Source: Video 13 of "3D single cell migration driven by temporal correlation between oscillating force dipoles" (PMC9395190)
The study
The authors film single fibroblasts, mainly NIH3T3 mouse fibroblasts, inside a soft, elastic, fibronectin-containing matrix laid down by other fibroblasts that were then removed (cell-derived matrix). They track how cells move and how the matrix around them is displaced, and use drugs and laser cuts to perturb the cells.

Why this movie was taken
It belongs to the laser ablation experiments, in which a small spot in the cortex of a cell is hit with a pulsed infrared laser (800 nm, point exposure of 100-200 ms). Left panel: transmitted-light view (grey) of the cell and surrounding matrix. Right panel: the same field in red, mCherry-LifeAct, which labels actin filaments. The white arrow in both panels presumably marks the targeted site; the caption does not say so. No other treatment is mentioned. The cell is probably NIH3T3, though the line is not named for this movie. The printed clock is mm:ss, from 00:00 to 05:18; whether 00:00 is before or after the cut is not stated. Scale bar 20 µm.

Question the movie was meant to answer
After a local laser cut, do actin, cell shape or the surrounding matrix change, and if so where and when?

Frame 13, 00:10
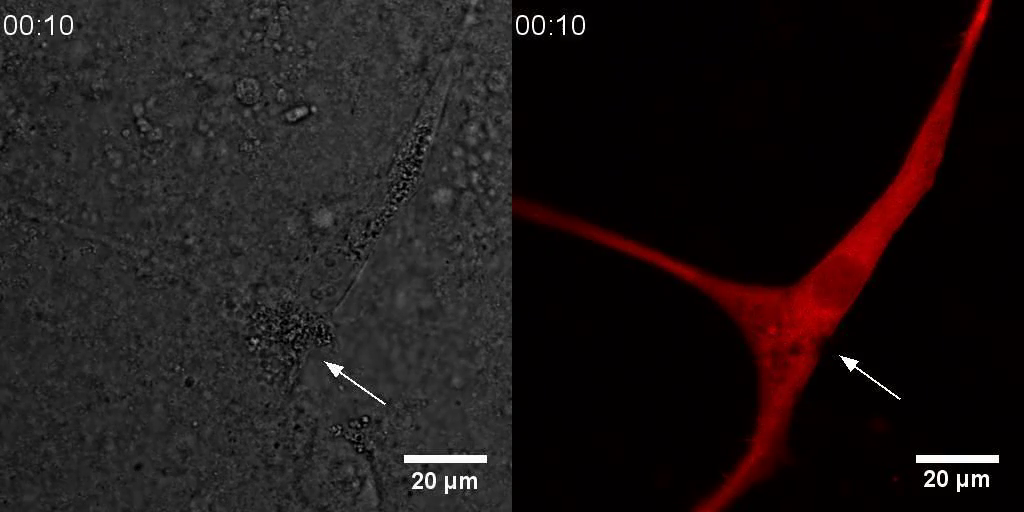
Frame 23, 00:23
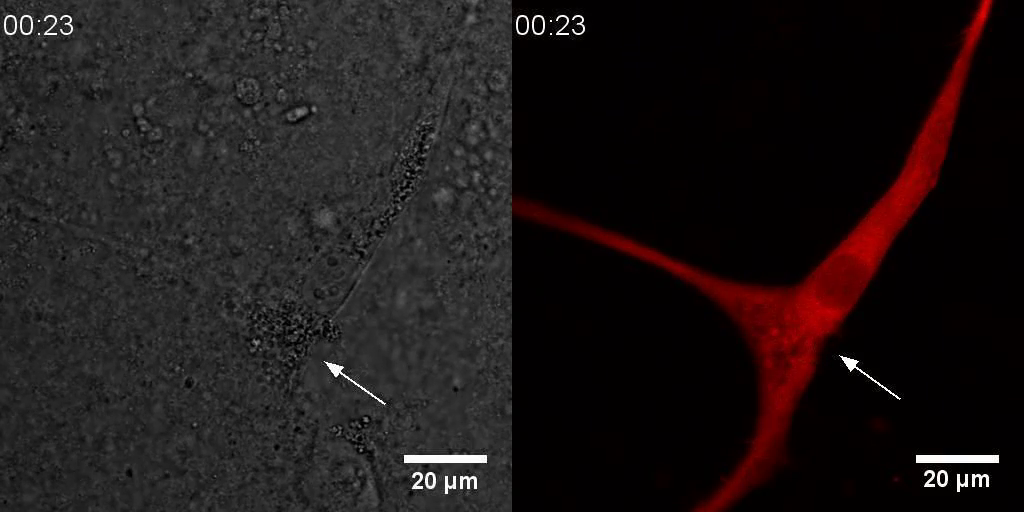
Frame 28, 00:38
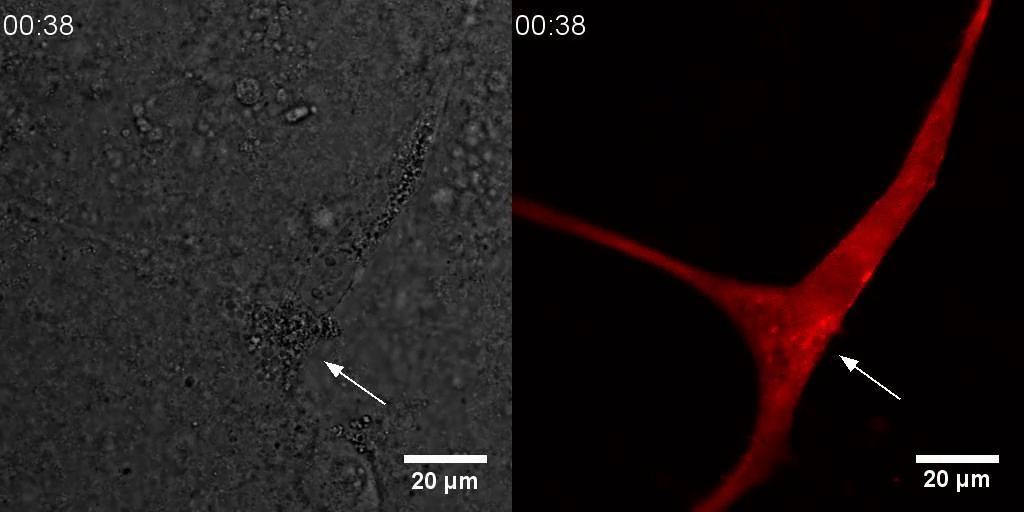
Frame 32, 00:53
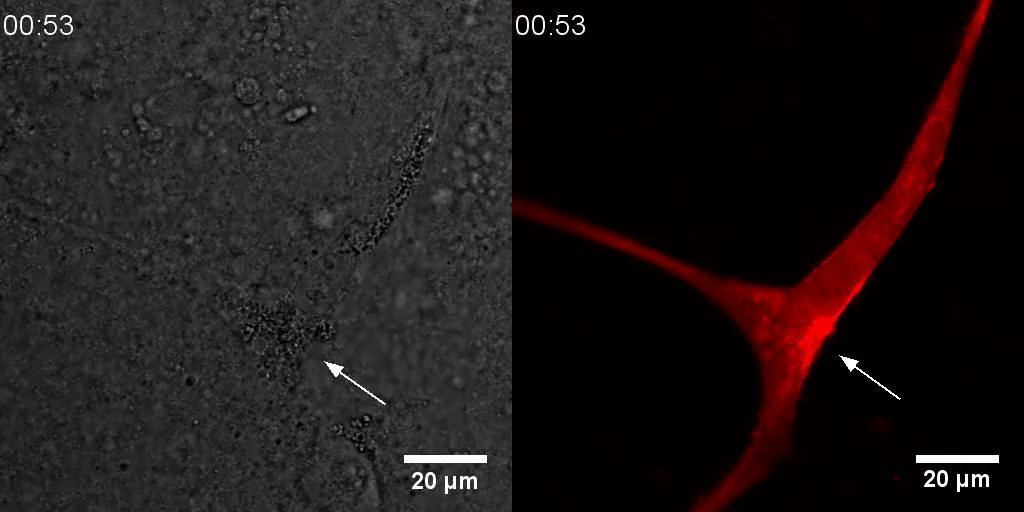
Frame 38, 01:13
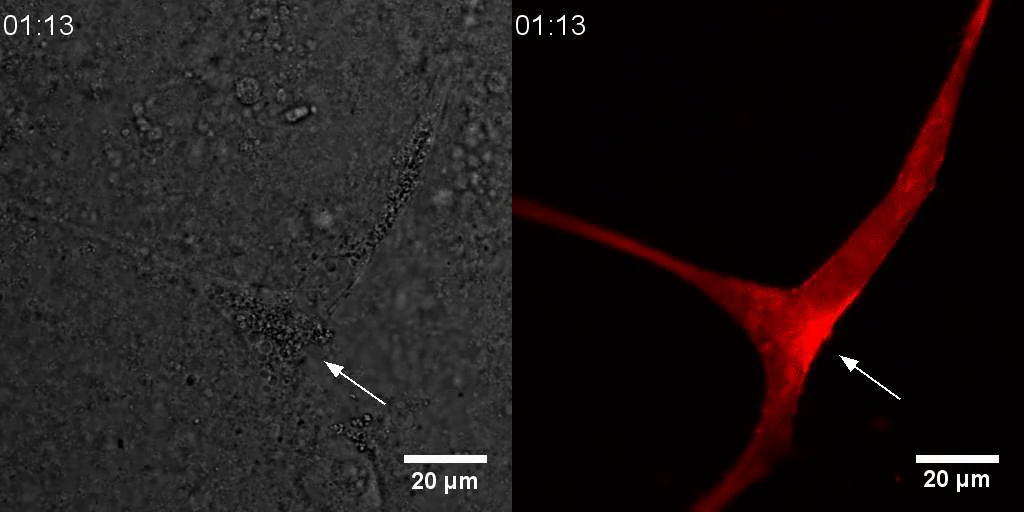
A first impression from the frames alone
One micrometre-scale cut relaxes the whole cell within seconds, then the cell pulls beyond its starting level. My frame-by-frame notes record the matrix beside all three arms sliding outward from about 00:06 to 00:23, reversing by 00:33, and moving inward past its pre-cut position beside the lower arm by 01:13. These displacements are mostly about 1 µm or less and cannot be re-measured on the contact sheets. Severing one patch of cortex should release mainly local tension if each arm bears load independently. Global unloading suggests either a mechanically continuous cortex with a common contractile centre, or a rapid cell-wide signal such as calcium that switches contraction off and then on. The overshoot suggests active over-recruitment of contraction, not simple resealing. The mechanism is inference.

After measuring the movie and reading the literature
Laser cut relaxes, then over-contracts cell's long axis
In the one three-armed fibroblast filmed, a laser hit on its edge let the matrix slide outward for about 20 seconds, mainly along the two arms joined by the cut edge and only weakly by the third, before it was pulled in past its starting point, a sequence the paper already largely reports.

First the limits: this is one cut in one cell, with five seconds of baseline, no sham, no inhibitor and no calcium or myosin signal. The movie can show where and when the matrix moved, not why.

A fibroblast stretched between three anchors pulls on its matrix, so cutting part of its contractile edge should let the matrix spring back. The first reader saw this at all three arms, followed by a pull beyond the starting level. Image correlation supports that for two arms of three.

Before the cut the matrix is still to within about 0.006 µm. From the first frame after it (00:06) the matrix moves outward beside the upper and lower arms, peaking at 0.41 and 0.59 µm at 00:23 with time constants of 7-8 s. Motion reverses by 00:33 and passes the starting position: the lower arm near 00:53, the upper near 01:08, or later if no drift is subtracted. Rigid motion explains 5% of the field at peak.

Beside the left arm the recoil is only 0.12 µm. Counting matrix patches alone, outward motion is about 0.5 µm toward the upper and lower arms, 0.17 toward the left arm and 0.14-0.21 in neighbouring sectors with no arm. This corrects my first map, which mixed in cell patches. The simplest reading is that the straight edge joining upper and lower arms was a tensed cable, and weakening it unloaded mainly those two arms. Against a tidy version, the armless field right of the wound also moves out 0.29 µm and never returns.

The later pull coincides with bright actin at the wound. Actin starts to rise between 00:18 and 00:33 and reversal falls in the same window, so their order is unresolved. Active contraction is likely; its motor is untested here. The left arm pulls in only after 01:28 and stays in, which could be a spontaneous cycle (about 8 min in these cells).

In the paper's other ablation movie none of three cuts repeats the recoil clearly: one is weak, one absent, one slow and one-sided. Figure 5b shows it in another cell.

The source already states that ablation relaxes cell and matrix and then contracts them with actin and myosin recruitment, and Figure 5c plots this cell along its upper-lower axis. Force spread along actin cables and exponential recoil after severing are known in 2D. What remains is the third arm's weak, late response and the cumulative overshoot, in a single cell.

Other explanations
(a) Uniform whole-cell unloading through a common contractile centre (first reader). FOR: some outward motion in most directions; 96% of left-arm patches positive at peak. AGAINST: left arm 0.12 against 0.41-0.59 µm, and no more than armless sectors at 180° and 210° (0.14, 0.21). Unequal starting tension or stiffness could also make the left arm weak. Probability 0.15.
(b) Cell-wide signal such as calcium, off then on. FOR: reversal, overshoot, late left-arm pull. AGAINST for the recoil: immediate and directional. No reporter. Probability 0.1 for recoil, 0.35 as a contributor to later contraction.
(c) Spontaneous cycle. FOR: about 8 min cycles reported in these cells; baseline only 5 s. AGAINST: onset at the cut, wound-site actin. Probability 0.02 for recoil, 0.15 for overshoot, 0.4 for the late left-arm pull.
(d) Drift, focus or scaling. FOR: nuclear focus changes after the cut, drift up to 0.45 µm by the end, an expansion-allowing fit explains 61-63% of the field at peak, which real extension would also do; unreversed motion on the right. AGAINST: rigid fit 5%, near-zero motion at 90-120°, lower-arm overshoot under three references (-0.31, -0.10, -0.20 µm at 270°, n=5, SE 0.15-0.16; the second is within error) and -0.43 to -0.51 by arm projection. Probability 0.04 for the recoil; amplitude bias likely.
(e) Laser heating or shock. FOR: no sham. AGAINST: motion grows for 17 s, directional. Probability 0.04.

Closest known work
Nearest: PMC9395190 (source; opened, figures viewed). Same cell, same relaxation then contraction. Left as new: the weak, then late and lasting, response of the third arm, and the cumulative overshoot, both in one cell.
PMC5477492 (opened, passages): local RhoA activation raises traction across the cell via stress fibres, with a contractile set point. Same: force spreads along actin cables. Differs: 2D, activation not cutting; notes that severed fibres contract over seconds.
PMC4559901 (opened, passages): femtosecond severing of stress fibres, Kelvin-Voigt retraction. Same: exponential recoil. Differs: 2D, fibre ends not matrix, no overshoot in the passages read.
PMC6636100 (opened, passages): laser-wounded HeLa cells enrich F-actin, myosin II not above baseline; differs from 5-S1a of the source.
PMC9989885 (opened for ablation words): nothing relevant.

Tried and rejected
Rigid drift (5% and 16%). Similarity fit with expansion (61-63% at peak, 26% at 01:13) cannot separate extension from scaling. First angular profile mixed cell and matrix patches; replaced by matrix-only profile, which lowers the arm values to about 0.5 µm and the contrast to about 3-fold. My earlier statement that reversal precedes the actin rise is withdrawn. Left-arm interior: 2 patches only, unreliable; whole-pixel tracking over that arm shows about 1 px or less early, up to 7 px inward later. Video 6 as control: no matrix image. Searches for a closer 3D ablation case found none.

